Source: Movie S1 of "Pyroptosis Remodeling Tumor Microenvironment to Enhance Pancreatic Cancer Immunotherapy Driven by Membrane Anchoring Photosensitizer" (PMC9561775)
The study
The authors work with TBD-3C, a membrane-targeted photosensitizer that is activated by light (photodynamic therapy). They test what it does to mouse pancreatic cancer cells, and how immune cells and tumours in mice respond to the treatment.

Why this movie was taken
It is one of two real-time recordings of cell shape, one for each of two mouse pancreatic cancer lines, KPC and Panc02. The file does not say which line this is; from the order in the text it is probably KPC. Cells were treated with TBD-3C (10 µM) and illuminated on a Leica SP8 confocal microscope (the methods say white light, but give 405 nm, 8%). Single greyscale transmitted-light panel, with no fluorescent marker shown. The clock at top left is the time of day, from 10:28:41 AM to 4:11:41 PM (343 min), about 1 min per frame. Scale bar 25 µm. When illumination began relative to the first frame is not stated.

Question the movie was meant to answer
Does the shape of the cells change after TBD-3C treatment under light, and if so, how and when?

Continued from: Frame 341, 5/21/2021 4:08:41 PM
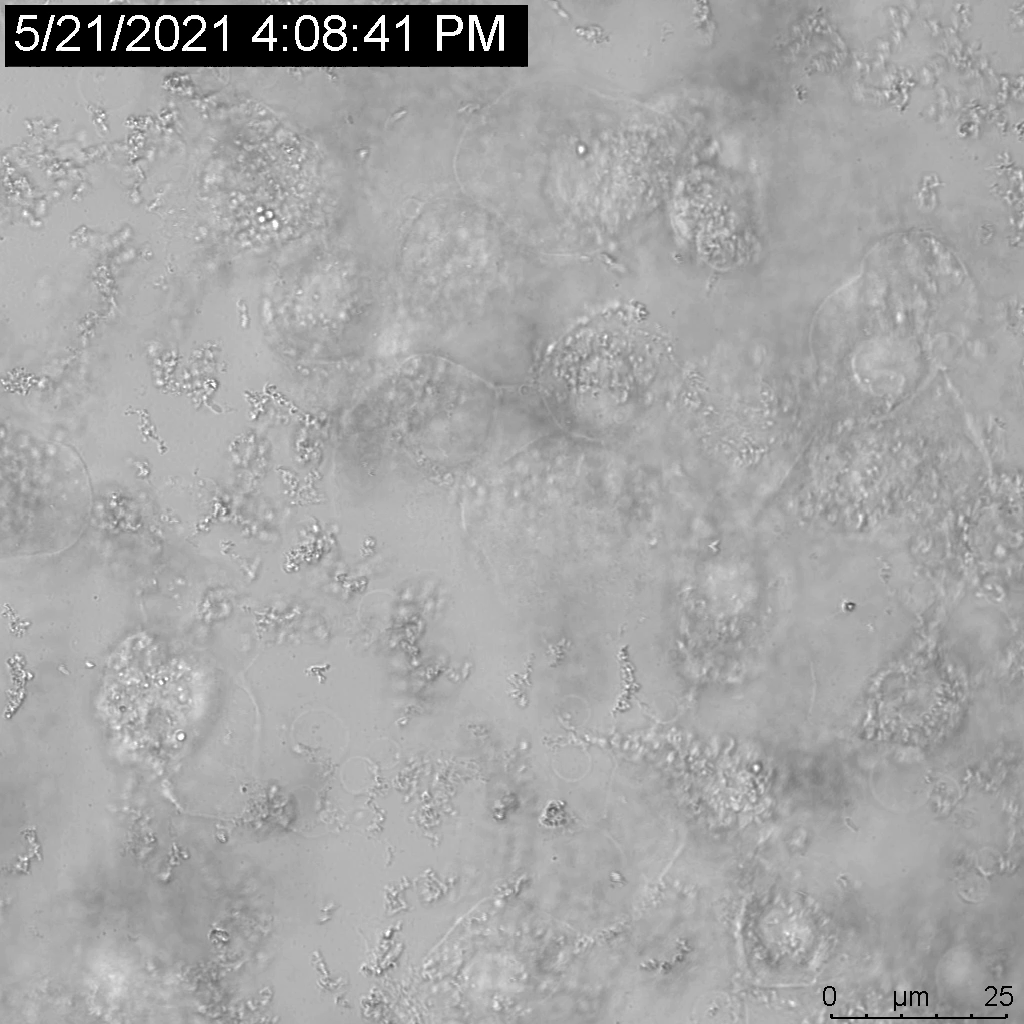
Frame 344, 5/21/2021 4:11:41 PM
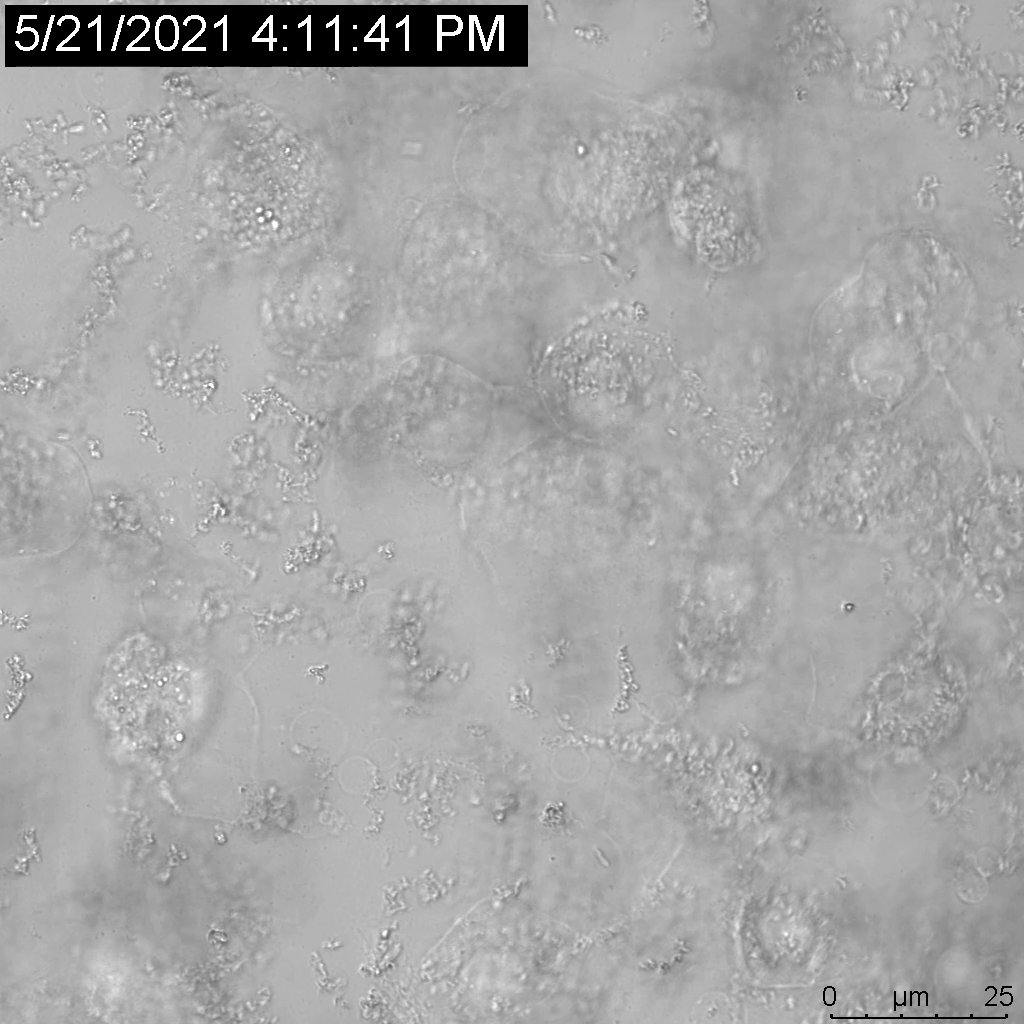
The cells end the recording as swollen, motionless remnants. Over these last three minutes no balloon grows, retracts or bursts, and no cell re-spreads. Focus is nearly steady here, so this stillness is a fairer test than the drifting intervals before it. Granules and bright droplets in the lower-left cell hold their places, and its balloon edge is now a slack, angled line rather than a taut arc, which fits lost pressure. Thin, clear vesicles beside it stay closed.

Outside the cells, a few granular fragments reorient or change outline from minute to minute without travelling far, probably loose parts of clumps that settled from the medium. Rod-like specks still come and go, with no sign of what they are.

Over the whole movie, shape changes fast and early: large balloons begin within about 6 minutes, grow fastest over the next quarter hour, and in several cells go on growing until noon or later. Each then stops at its own time, and several shrink slowly for hours, but none re-spreads. Whole nuclei without visible fragmentation favour lytic death over classical apoptosis. Pyroptosis is possible, but shape cannot separate it from direct oxidative membrane damage, and no unlit or drug-free control is shown.

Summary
These pancreatic cancer cells hold their shape by balancing ion pumping, membrane integrity and actin-myosin tension. TBD-3C plus light probably oxidises the plasma membrane, so ions and water enter and membrane lifts off a weakened cortex. At 10:28 most cells are spread and joined in chains. The first large, organelle-free balloons rise at 10:34 to 10:35, blebs on single cells merge into one envelope, and expansion is fastest until about 10:49. Several cells go on inflating until noon or later, and one island cell starts its balloon only at about 11:22. Then each stops at its own time: below the island at about 11:47, upper-left at 12:02, lower-left at 12:33, the late-responding cell at about 1:02. Several of these turns coincide with sudden shifts of touching cells by up to about 1 µm while debris stays still. Shrinkage is slow and partial: the upper-left edge draws in about 11 µm by 1:41, the lower-left about 6 µm by 3:25. No cell re-spreads. After about 3:26 focus and stage drift account for most changes. Visible nuclei stay whole, which favours lytic death over classical apoptosis, and many envelopes still look closed near the end.

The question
Yes: the cells change from spread and angular to rounded, swollen and ballooned, starting within about 6 minutes of the first frame and involving nearly all cells by 11:00. Swelling then ends cell by cell and partly reverses by slow shrinkage, without recovery. The 10:28 and 12:15 frames show the contrast most clearly, 3:07 shows that it lasts, and 3:36 shows whole nuclei near the glass. The movie answers how shape changes clearly, but when and why only partly. The start of illumination is not stated, so delay after light is unknown. Without unlit or drug-free controls, cause cannot be assigned to TBD-3C, and without a dye or gasdermin marker, pyroptosis cannot be separated from direct membrane damage.

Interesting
1. One island cell balloons about 45 minutes after its neighbours. It may carry less photosensitizer, or have better antioxidant defence or membrane repair. The delay is clear; the cause is a guess. Image TBD-3C uptake and lipid peroxidation per cell, and block calcium-dependent repair.

2. Balloons turn from growth to slow shrinkage at cell-specific times, some with a jolt. The timing is clear; that the membrane then begins to pass proteins is a guess, and a jolt could also be an attachment giving way. In macrophages, pyroptotic cells lacking NINJ1 balloon without final rupture (PMC9754625), so swelling and rupture can be separate steps. Add dextrans of several sizes, propidium iodide and LDH release, and compare gasdermin or NINJ1 knockout cells and osmotic protection.

3. Granular clusters build up between the cells, mostly from 11:11, and arrive in whole clumps out of the medium. They could be aggregated drug, protein or cell debris, or bacteria like the rod-like specks already present at 10:28. Their arrival is clear, their identity is not. The companion movie's medium stays much clearer, so they are not an inevitable part of the response. Use membrane and DNA dyes, TBD-3C fluorescence, culture tests and cell-free drug controls.

